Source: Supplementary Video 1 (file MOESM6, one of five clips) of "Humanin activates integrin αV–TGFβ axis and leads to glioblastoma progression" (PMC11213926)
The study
The authors treat patient-type glioblastoma stem cells in culture with humanin, a small peptide encoded in mitochondrial 16S rRNA, and test what integrin and TGFβ signalling have to do with the cells' response.

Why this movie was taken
It belongs to a set comparing X02 glioblastoma stem cells given scrambled humanin (control), humanin, or humanin with a further treatment. Cells were placed on a dish coated with Cell-Tak adhesive, treated the next day and recorded for 24 h on a Nanolive 3D Cell Explorer-fluo. The image is a single grey panel; no fluorescent marker is described, and on this type of microscope grey level normally reflects refractive index. Humanin was 20 µM. This file is captioned "Humanin + TGFβ", but an earlier file has the same caption and the listed treatments include anti-TGFβ, so this one is probably humanin plus neutralising anti-TGFβ antibody (1 µg/mL) rather than TGFβ (0.5 ng/mL); this is unsure. No clock or scale bar is visible in the frames supplied.

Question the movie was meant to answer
How do the cells' shape, position and movement behave over time under this combined treatment?

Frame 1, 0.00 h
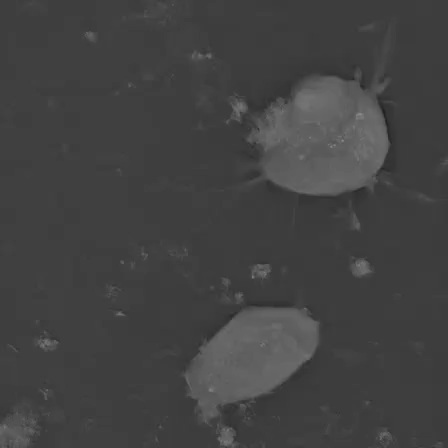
These are glioblastoma stem cells, tumour cells that normally grow as floating spheres but are held here on Cell-Tak, a mussel-protein glue that can anchor them without integrin binding. To spread and crawl, such a cell pushes out actin-driven protrusions, grips the substrate or its own secreted matrix through integrins, and pulls with actomyosin. In other systems αv integrins also release active TGFβ from its latent complex [PMC6436929], and TGFβ can in turn raise integrin and matrix production. The experiment asks what humanin does to shape and movement when TGFβ signalling is also altered, probably blocked by antibody, though the label is uncertain.

Both bodies are attached but compact. The upper one is rounded and thick, and faint internal seams with a smooth dome on top suggest that it may be two cells pressed together rather than one. Thin fibres radiate from its margin; these could be filopodia exploring the surface or retraction fibres left as the edge withdrew, and one frame cannot say which. A rough, irregular patch on one flank may be a ruffling protrusion or adherent debris. Its dense granules, bright by refractive index, are probably lipid droplets or other vesicles. The lower cell is elongated and smooth-edged, with few protrusions, so it has a long axis but no clear leading edge. Upper and lower bodies do not touch, and both look intact.

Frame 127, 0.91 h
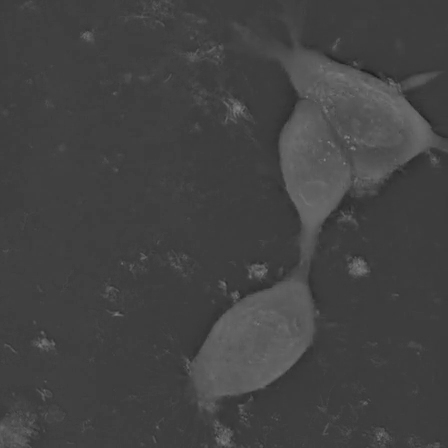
The compact upper mass opens out into two cells pressed together, which spread and polarise. A boundary between them is visible within about 0.1 h and is clear again by mid-interval. They may be daughters re-spreading after division, which would fit the rounded start and retraction-like fibres, but a nucleus-like outline already shows in the outer cell at about 0.1 h and I saw no chromosomes or furrow, so two older neighbours are at least as likely. The inner partner shows two adjoining oval outlines at 0.6–0.8 h, probably a lobed nucleus or two nuclei. The rough flank patch vanished within minutes, favouring a ruffle or blebbing margin over debris.

Spreading is slow at first, then fast. The outer cell flattens into a polygon with broad processes, while its partner narrows to a spindle and extends a tapered process to the lower cell, whose near end is drawn out to meet it between about 0.8 and 0.9 h. Actin-driven extension and new adhesions probably power this, with tension along the bridge. Whether the cells merely touch or share cytoplasm is unresolved. Protrusion and spreading thus persist under this treatment; its effect needs the controls.

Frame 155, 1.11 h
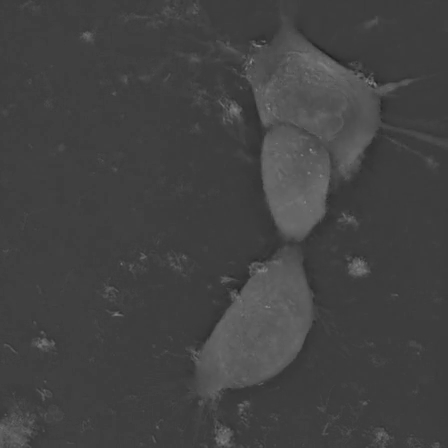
The outer cell of the upper pair has turned from spreading to crawling. It moves as a whole, nucleus included, toward the side where a narrow process has widened into a broad front with ruffles at its edge. The opposite corner withdraws and rounds off, leaving long, thin fibres still stuck to the surface. This fits actin polymerisation driving the front while myosin contraction and adhesion release free the rear, and it identifies these trailing fibres, at least, as retraction fibres. A ruffled margin beside its partner persists.

The bridge to the lower cell shortens within minutes. The partner pulls in its tapered process and becomes blunt and compact, while the lower cell stretches toward it with its far end held in place. Contraction along the bridge could do both. A dark line now separates their tips, so broad cytoplasmic sharing looks unlikely, though a fine link may remain. Under this treatment, gripping, pulling and release all still work.

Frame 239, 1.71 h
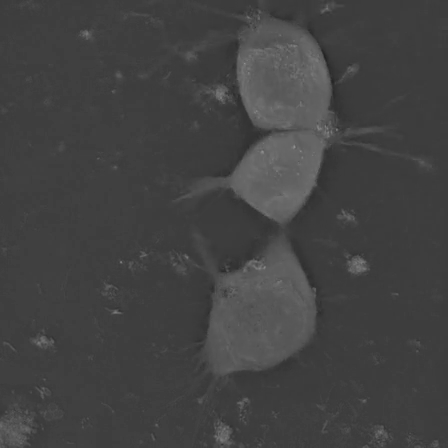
The upper cell switches from spread to compact, while its two neighbours start exploring sideways. Over about half an hour it withdraws the broad sheet that had wrapped its partner's shoulder. Its body rounds up close around the nucleus, leaving anchored fibres and a ruffled patch at the corner of their contact. Loss of front adhesions and actomyosin contraction probably drive this; contact inhibition by the partner is possible. The boundary between the two ends as a clean line, so they stay paired but separate.

New protrusion is quicker. The partner, blunt until about 1.6 h, extends a process more than half its own width within minutes, and the lower cell puts out another on the same flank as its far end pulls in, trailing fine fibres. A shared cue or changed tension along the chain could explain the near-synchrony, but so could coincidence. The tips remain apposed, possibly adhering. Polarity is thus short-lived: the cells re-aim protrusions more than they travel.

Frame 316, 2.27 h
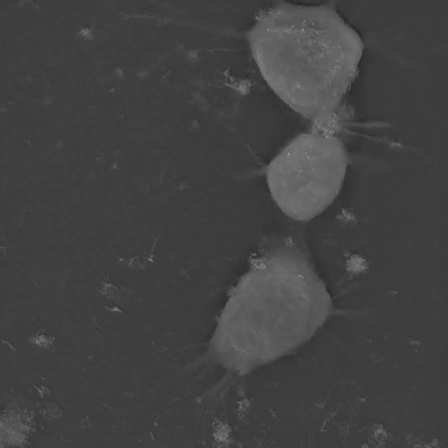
The upper pair peels apart until only one corner holds, while the upper cell starts crawling again. Its body shifts away from its partner, broadening at the far side and tapering toward the contact, probably through new protrusion and adhesion in front with contraction behind. The shared boundary shrinks progressively to a granular patch that barely moves over this interval as both cells change shape around it. Fibres still run outward from it, so it may be a ruffled margin that is temporarily anchored, or material trapped at the contact.

The partner loses its side process abruptly, between about 1.8 and 1.9 h, then rounds up and raises its first smooth bulges, one at 1.90 h and several around its free end at 2.03 h. Fast adhesion release followed by cortical contraction would explain this: myosin-driven pressure can push membrane off the cortex as a bleb when grip is lost. The free end nears the lower cell again at about 2.0 h, then draws back, leaving a clear gap, so any lasting link there was weak. The lower cell also withdraws its side process, keeps a thin sheet facing the gap, and extends fine protrusions on its opposite flank. Exploration thus continues, but individual protrusions rarely last.

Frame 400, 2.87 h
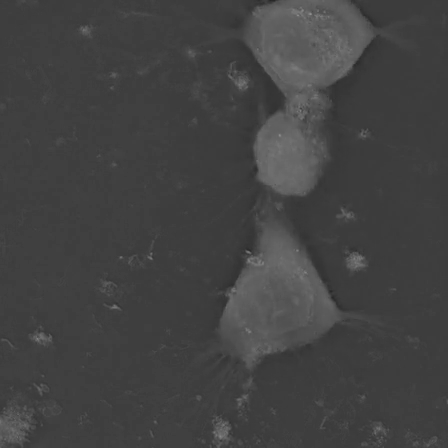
The middle cell reaches out, then contracts, and blebs in the process. Until about 2.5 h it draws into a diamond pointing at the lower cell; their tips nearly meet by 2.6 h, as it sends a process sideways. It then rounds up and retreats toward the upper cell, leaving fine fibres. Smooth bulges appear on one flank at about 2.5–2.6 h and on the opposite flank at 2.77–2.81 h, each set lasting only minutes. These are probably blebs, membrane pushed off the cortex by myosin-generated pressure; their short life and changing site argue against advanced apoptosis.

The granular patch travels with the upper pair and widens along the middle cell's flank while its outward fibres disappear, so it is not fixed to the dish: a ruffled margin or carried material fits better. A nearby speck is pulled inward as those fibres vanish, suggesting they transmitted tension.

The upper cell keeps moving away and pulls out a fibre-tipped corner. The lower cell spreads into a triangle, one corner gripping sideways and another following the retreating partner, so contact-seeking continues without stable union.

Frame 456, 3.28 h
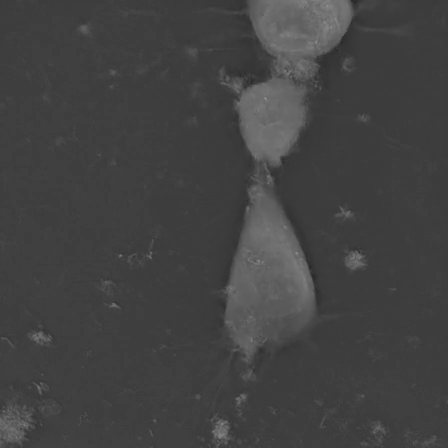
The middle cell enters sustained blebbing, while the whole chain shifts toward the upper cell's side. It is round by 2.94 h, and from 2.98 to 3.24 h smooth bulges appear at changing sites around its margin, several at once. At 3.28 h the prominent ones are absent and the cell is broader toward its partner, tapering toward the lower cell, but one quiet moment cannot show that it has regained grip. Loss of adhesion with high cortical myosin tension probably drives the blebbing. Bulges that come and go within minutes on a cell that stays whole fit this better than advanced apoptosis, which is not excluded; I see no furrow or chromosomes to indicate division.

The upper cell rounds fastest, pulling in its side corners within about four minutes and leaving retraction fibres as it moves on. The granular patch leaves the middle cell's flank but follows the upper cell, so it probably belongs to that cell's trailing side or is material it drags.

The lower cell releases its side corner more gradually, becoming a teardrop whose tip advances toward the middle cell. Strands persist in the gap, so contact guidance or traction could link their movement.

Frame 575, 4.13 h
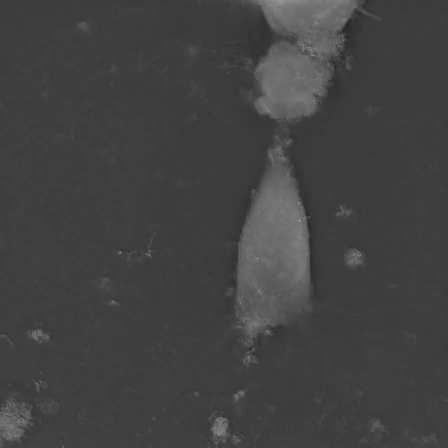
The middle cell blebs again at 3.33–3.37 h, pulls back to its partner, then resumes blebbing, so its bouts are separated by only minutes of calm. From 3.42 h it raises a blunt point toward the upper cell. It crosses the gap and presses against that cell by 3.70 h, smooth-edged while it does so, probably through protrusion and contact-led contraction. Bulges then appear on the partner-facing side at 3.85 h, and differently placed lobes make the margin lumpy through 4.13 h. Changing sites fit repeated blebbing under high cortical tension; the cell stays whole, but apoptosis cannot be excluded.

The lower cell follows by stretching and narrowing until 3.70 h. When the upper pair slips back at 3.85 h, its tip retreats too. Matching movement in both directions, with strands still spanning the gap, favours mechanical coupling over coincidence. It then shortens and broadens around an oval, nucleus-like outline, with its rear advanced less than its tip. The granular patch stays at the pair's contact, now overlapping the middle cell's flank, so it cannot be assigned to one cell.

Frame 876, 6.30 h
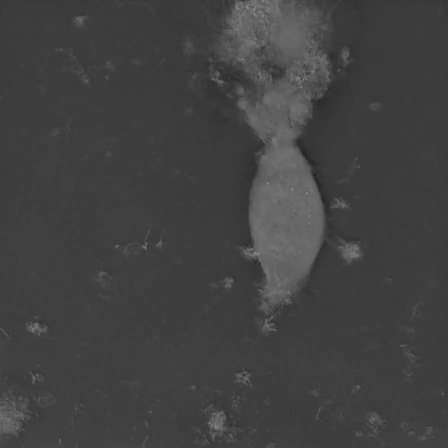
The chain closes up: the lower cell regains contact with the middle cell, which blebs almost continuously and then loses its rounded outline against its partner. Smooth bulges crowd its outer flank from 4.3 to 5.3 h, and at about 5.2 h it blebs while tapering toward the lower cell, so high cortical tension and reaching out occur together. From 5.58 h its visible area shrinks, yet large round bulges still appear at 5.7–5.8 and near 6.2 h, the first nearly separate from the body; by 6.30 h it is a rough wedge. The upper cell's granular, ruffled margin probably spreads beside or over it, but volume loss or late apoptosis could look similar, and shedding of blebs cannot be ruled out.

The lower cell's tip reaches it by about 5.2 h, slips back with it, and the contact then widens into a short neck by about 6.1 h. I can no longer see a clean boundary there, which suggests adhesion or overlap rather than proven fusion. After 5.58 h the lower cell rounds its flanks and draws in its rear corners, becoming spindle-shaped. The speck nearest its rear is carried forward while specks to either side stay put, so its trailing fibres probably pull during myosin-driven retraction.

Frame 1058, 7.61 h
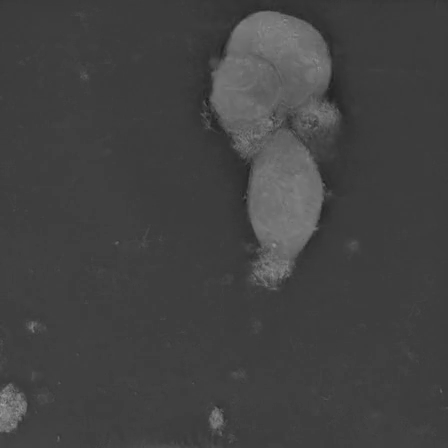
The upper group gathers into a compact, thick cluster, and its two visible cells look intact and rounded rather than collapsing. Between 6.30 and 6.52 h the middle cell's wedge fades and the group becomes hazy while the lower cell stays sharp, so part of the group probably lifted or climbed over its neighbour. From 7.17 h a smooth, rounded cell lies against its partner across a clean curved boundary. If it is the middle cell, this weakens late apoptosis, but I cannot trace it through the haze; division or a hidden third cell remains possible. Surface specks dim at 7.61 h, so a higher focal plane exaggerates the final smoothness.

The lower cell's tip advances into the cluster's notch by 7.17 h, its rear following modestly, then it shortens and broadens, consistent with contraction. A visible edge now separates it from the cluster, so the earlier neck was probably overlap, not fusion. Granular patches flank the contact, probably ruffled margins or trapped material. Cell–cell adhesion and cortical tension now seem to outweigh spreading.

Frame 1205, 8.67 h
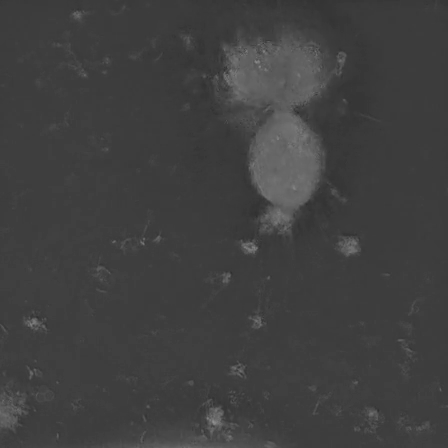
The lower cell shortens from a spindle into an ovoid, then frees its rear and closes on the upper pair. From 7.61 to 7.97 h it broadens while its contact end stays near the pair, so this phase looks more like cortical contraction than crawling. Later its granular tail rests against a surface clump until 8.50 h; by 8.67 h the tail has pulled clear and the body has shifted toward the pair. Gradual tension build-up followed by adhesion release probably explains this slow-then-fast retraction. Fine lines extend behind it, consistent with retraction fibres, while the specks stay put, so they are not being pulled now.

The upper two cells remain separate, with a clear boundary at 7.97 h that is still traceable at 8.32 h, which makes disintegration of either less likely. From 8.14 h the focus lies nearer the dish, so their haze and apparent shrinkage do not show cell loss. At this level their margin is rough and fibre-fringed, indicating that the rounded cluster probably keeps surface anchors. Its base changes outline by 8.67 h, but respreading is uncertain.

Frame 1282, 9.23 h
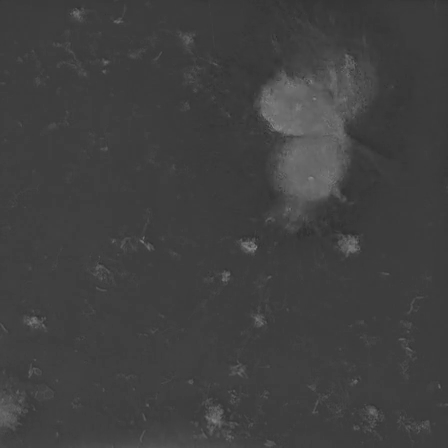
The three cells compact further by bringing the upper pair back toward the lower cell, reversing the earlier pattern in which the lower cell mostly followed. At 8.77–8.95 h the upper mass resolves into two lobes. The lobe on the open flank then rounds up and swings in, with a cleft separating it from its partner by 9.13 h. This supports two intact cells, though I cannot say which is the original middle cell.

The narrow contact with the lower cell widens mainly after 8.95 h into a broad, nearly straight boundary by 9.23 h. The lower cell's near end blunts while its rear body margin barely advances. Cortical contraction with growing cell–cell adhesion, probably cadherin-based, would explain this; the distinct boundary argues against fusion.

The partner becomes hazy and streaked while the swinging cell stays sharp, so it has probably lifted, or flattened at its edge. A thin strand running outward from the three-cell junction could be a new process or an older fibre under tension.

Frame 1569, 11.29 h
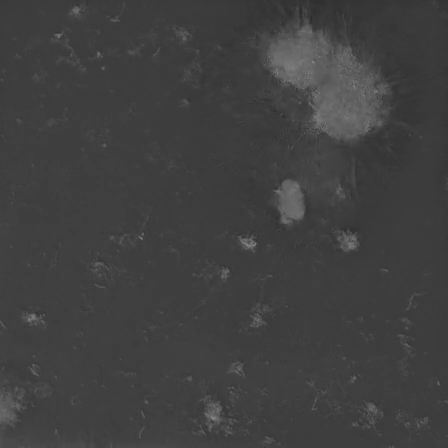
The three-cell cluster comes apart, and the lower cell pushes out a large lobe before its main body fades from the focal plane. The hazy partner returns by about 9.6 h as an intact, rounded cell, so its fading was probably a change in height. As this cell broadens, the lower cell's broad contact with the swinging cell gives way to a neck onto the partner by 10.26 h; the earlier adhesion was therefore not lasting. The upper pair then turns, the swinging cell moving away from the lower cell, while radiating fibres suggest continued surface anchorage.

From about 10.7 h a hazy bulge appears on the lower cell's free flank. By 10.80–10.85 h it is a dense, smooth lobe joined to the body by a curved neck, so it most likely grew from that cell: a very large bleb or a blunt, pressure-driven protrusion. Between 10.89 and 11.02 h the body dims beside it while the lobe stays sharp, which fits the body lifting off the dish and the lobe holding on. By 11.29 h the lobe is a roughened oval with only faint haze beside it. Apoptotic fragmentation or unequal division is possible but not demonstrated, and a newcomer is unlikely given the neck.

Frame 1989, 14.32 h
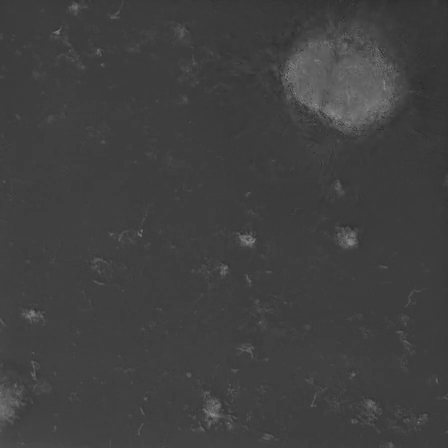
The lower cell changes shape faster than at any earlier time, then loses its sharp outline and is drawn in beneath the pair, which compacts into an almost round doublet. Beside the small oval, smooth lobes come into focus at 11.67 h. By 11.80 h two bodies lie end to end, the smaller with a tapered process and the larger with a hooked tip, and by 11.93 h a joined, branching set of blunt lobes reaches toward the pair. All are gone from focus by 12.06 h. Such quick, blunt lobes suggest pressure-driven, bleb-like protrusion by a cell with little grip, though fragmentation could also look like this; I see no chromosomes to indicate division.

A cell-sized haze persists below the pair and reaches its underside by about 12.4 h. It becomes a granular wedge attached there at 12.97 h and is flush with the pair's outline by 13.3 h. This sequence favours the cell joining or climbing onto the pair over floating off, but the haze hides its outline. Surface specks stay sharp, so refocusing alone is unlikely.

The pair turns, its cleft fills, and marginal fibres become faint by 14.32 h, while a seam still separates two lobes. Cell–cell adhesion and cortical tension probably outweigh substrate grip, recalling how these cells grow as spheres.

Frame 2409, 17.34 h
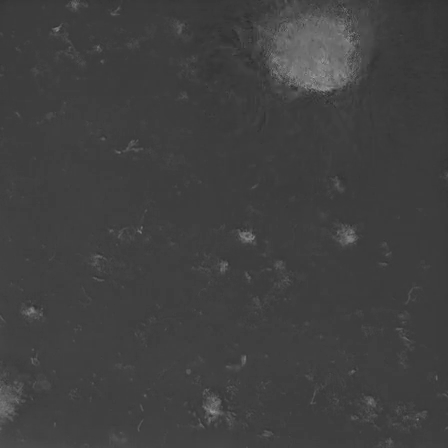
The pair rounds up in place into a single compact mass, then travels away from where the lower cell was lost, moving as a unit. The seam between the two cells is gone by 14.82 h and does not return. Tighter adhesion or one cell rolling over the other would explain this better than fusion, which nothing here demonstrates.

Until about 16 h neither the far nor the near margin advances much; the flanks draw in instead, leaving a taper with a short granular point at the near side. That point is pulled in between about 16.5 and 16.9 h, and from then on both margins shift together, the near one fastest, leaving a smooth, rounded rear and carrying the mass roughly a quarter of its diameter by 17.34 h. This sequence suggests a lingering adhesion that resisted cortical contraction and then released. The point could also be part of the missing cell, which does not otherwise reappear.

Surface clumps stay put, so the cluster itself is moving. I see no broad leading sheet, though streaks around the thick mass may be optical and could hide fine fibres. Its roughly one-tenth smaller outline may reflect stacking or lifting rather than volume loss.

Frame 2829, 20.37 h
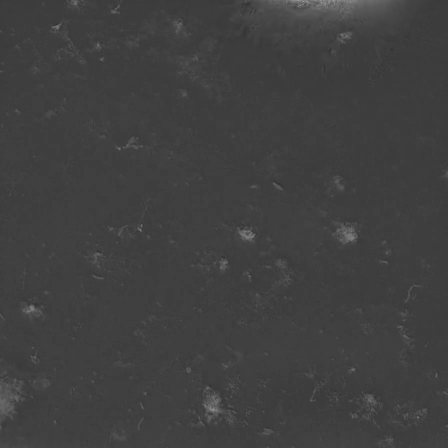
The compact cluster keeps crawling in the direction it had already taken, until only its hazy rear remains in view. Its rear margin advances steadily at first and fastest between about 17.75 and 18.25 h. It then slows, nearly stopping after about 19.5 h, having covered about 0.7 of a cluster diameter overall while the surface clumps stay put. A free-floating mass would probably drift away faster, so this slow, uneven travel fits a raised cluster still held by adhesions that grip, load and release. The exiting part looks broader from 18.35 h, perhaps through spreading, rotation or contact with cells beyond the field, but its front is out of view and the brightening there is an effect of the field edge.

A granular patch lies at the cluster's trailing corner at about 18.4–18.7 h, is freed behind it by 19.0 h and stays in place. It could be membrane or matrix left at a torn adhesion, or surface material the cluster had covered. A faint line toward the cluster at 18.86 h might be a stretched fibre.

The missing lower cell does not reappear on the vacated surface, so its fate stays open: inside the cluster, or floated away.

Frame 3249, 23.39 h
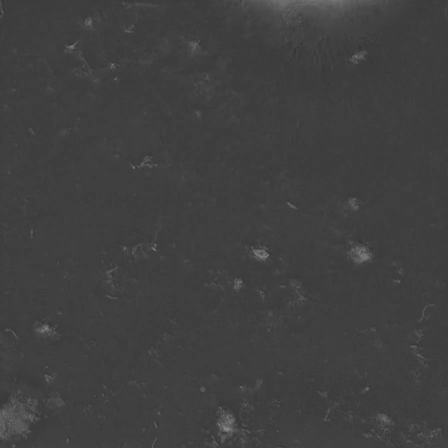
The cluster has slowed but probably keeps creeping away, with only its hazy rear in view. Every surface clump and fibre shifts together, nearly half of it in one quick step at about 20.5–20.75 h and the rest slowly, which means the stage drifted rather than that cells pulled on them. The drift should have carried the cluster back into view, yet its rear stays at the field edge, so it retreated over the dish by roughly a fifth of its diameter. The granular patch moves with the clumps and separates further from the cluster, so it is surface-bound and not under visible tension. Weak, short-lived adhesions balanced by high cortical tension could produce such slow travel, but the cluster's front and grip are out of view. Fine streaks around its rear may be optical.

No cell respreads on the vacated surface, and the lower cell's fate remains unknown. Over the recording these cells went from brief spreading, pulling and blebbing to compact, collective movement; attributing that to humanin or TGFβ needs the control movies.

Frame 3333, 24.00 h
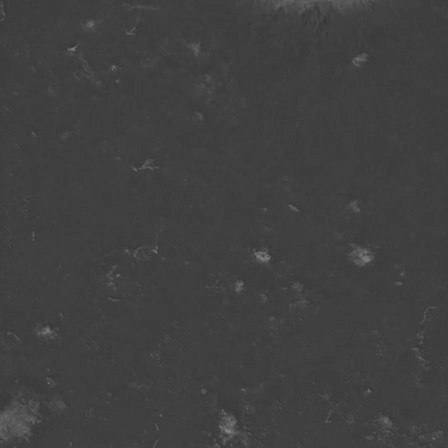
The cluster probably edges slightly further away, but only a shallow strip of its hazy rear remains in view, so its motion is barely measurable. Surface clumps and fibres drift together by a small amount in the direction that should expose more of the cluster, yet less of its rear shows at 24.00 h. Slow retreat, rounding up or a change in height would each fit. The streaks around it sharpen and fade between time points, so they are more likely optical than retraction fibres and cannot tell us how the cluster grips the dish.

The granular patch keeps its shape and place among the other clumps, consistent with surface-bound material rather than a living protrusion. No cell respreads on the vacated surface, and the missing lower cell does not return. The recording therefore ends without evidence of recovered spreading here, but with the cluster mostly out of view it cannot show whether its cells remain viable or motile.

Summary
Glioblastoma stem cells move by balancing actin-driven protrusion and adhesion to the dish against actomyosin contraction and cell–cell adhesion. Here that balance shifted from spreading toward clustering. From 0 to 0.9 h a compact mass resolved into two cells, which spread and reached toward a third. From 1.1 to 2.9 h the cells crawled, left retraction fibres and repeatedly extended and withdrew processes, so grip and traction worked but rarely lasted. The middle cell blebbed in bouts from about 1.9 h, heavily from 3.0 to about 6.6 h, probably because cortical tension exceeded adhesion. The lower cell rejoined the others at about 5.2 h, and by 7.61 h all three were compact and touching. That group broke up between 9.6 and 11.3 h. The lower cell pushed out a large lobe at about 10.8 h, changed shape rapidly until 12.0 h, then became a haze that met the pair's underside and was lost in its outline by 13.3 h. The pair formed a rounded doublet by 14.32 h, lost its visible seam by 14.8 h, and from about 16.5 h travelled as a unit until only its rear remained in view.

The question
This movie answers the question partly. Under this treatment the cells first spread, polarised and moved individually (0.91–2.27 h), then passed through blebbing, contact and rounding (1.9–7.61 h), and finally moved as a compact cluster without a visible broad leading sheet (about 16.5–20.4 h, roughly one cluster diameter in all). Motility therefore persisted while spread shape did not. The description rests on three cells; one was lost from view, and after about 20 h the cluster's front lay outside the field, so late behaviour and viability are unknown. Height changes and stage drift also limit measurement. The rounding is not evidence for a treatment effect: in the scrambled-humanin clip of this set, spread cells also drew together into a compact group, though one kept re-extending processes. In the humanin-only clip several cells stayed elongated with long processes before leaving the field, and in the humanin plus GLPG0187 clip most stayed flat to the end. Each is a single field, so a comparison needs more cells and confirmation of whether TGFβ was added or neutralised.

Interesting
First, the middle cell's blebbing alternated with reaching out (1.9–6.6 h). This could be reversible, myosin-driven detachment stress rather than death. Confidence is moderate; a live caspase reporter, with and without a myosin II or ROCK inhibitor, would test it.

Second, the lower cell's tip advanced and retreated with the upper pair while strands spanned the gap (3.3–5.2 h), suggesting mechanical coupling through thin tethers, perhaps nanotubes or shared retraction fibres. Confidence is low to moderate. Laser-cutting a strand and watching for recoil would test tension; membrane and actin labels would identify it.

Third, the lower cell showed two nucleus-like outlines at about 7.7–8.0 h, later threw out large blunt lobes (10.8–12.0 h), and then disappeared against the pair, which lost its seam and moved as one rounded mass. This could be a poorly attached cell using pressure-driven protrusions before joining an early sphere, but two overlapping cells, or fragmentation, would also fit. I am fairly sure of the compaction, but not of the lower cell's fate. Differently labelled cells with a nuclear marker, imaged in full depth, would settle it, and cadherin blockade or traction-force imaging would test the adhesion balance.

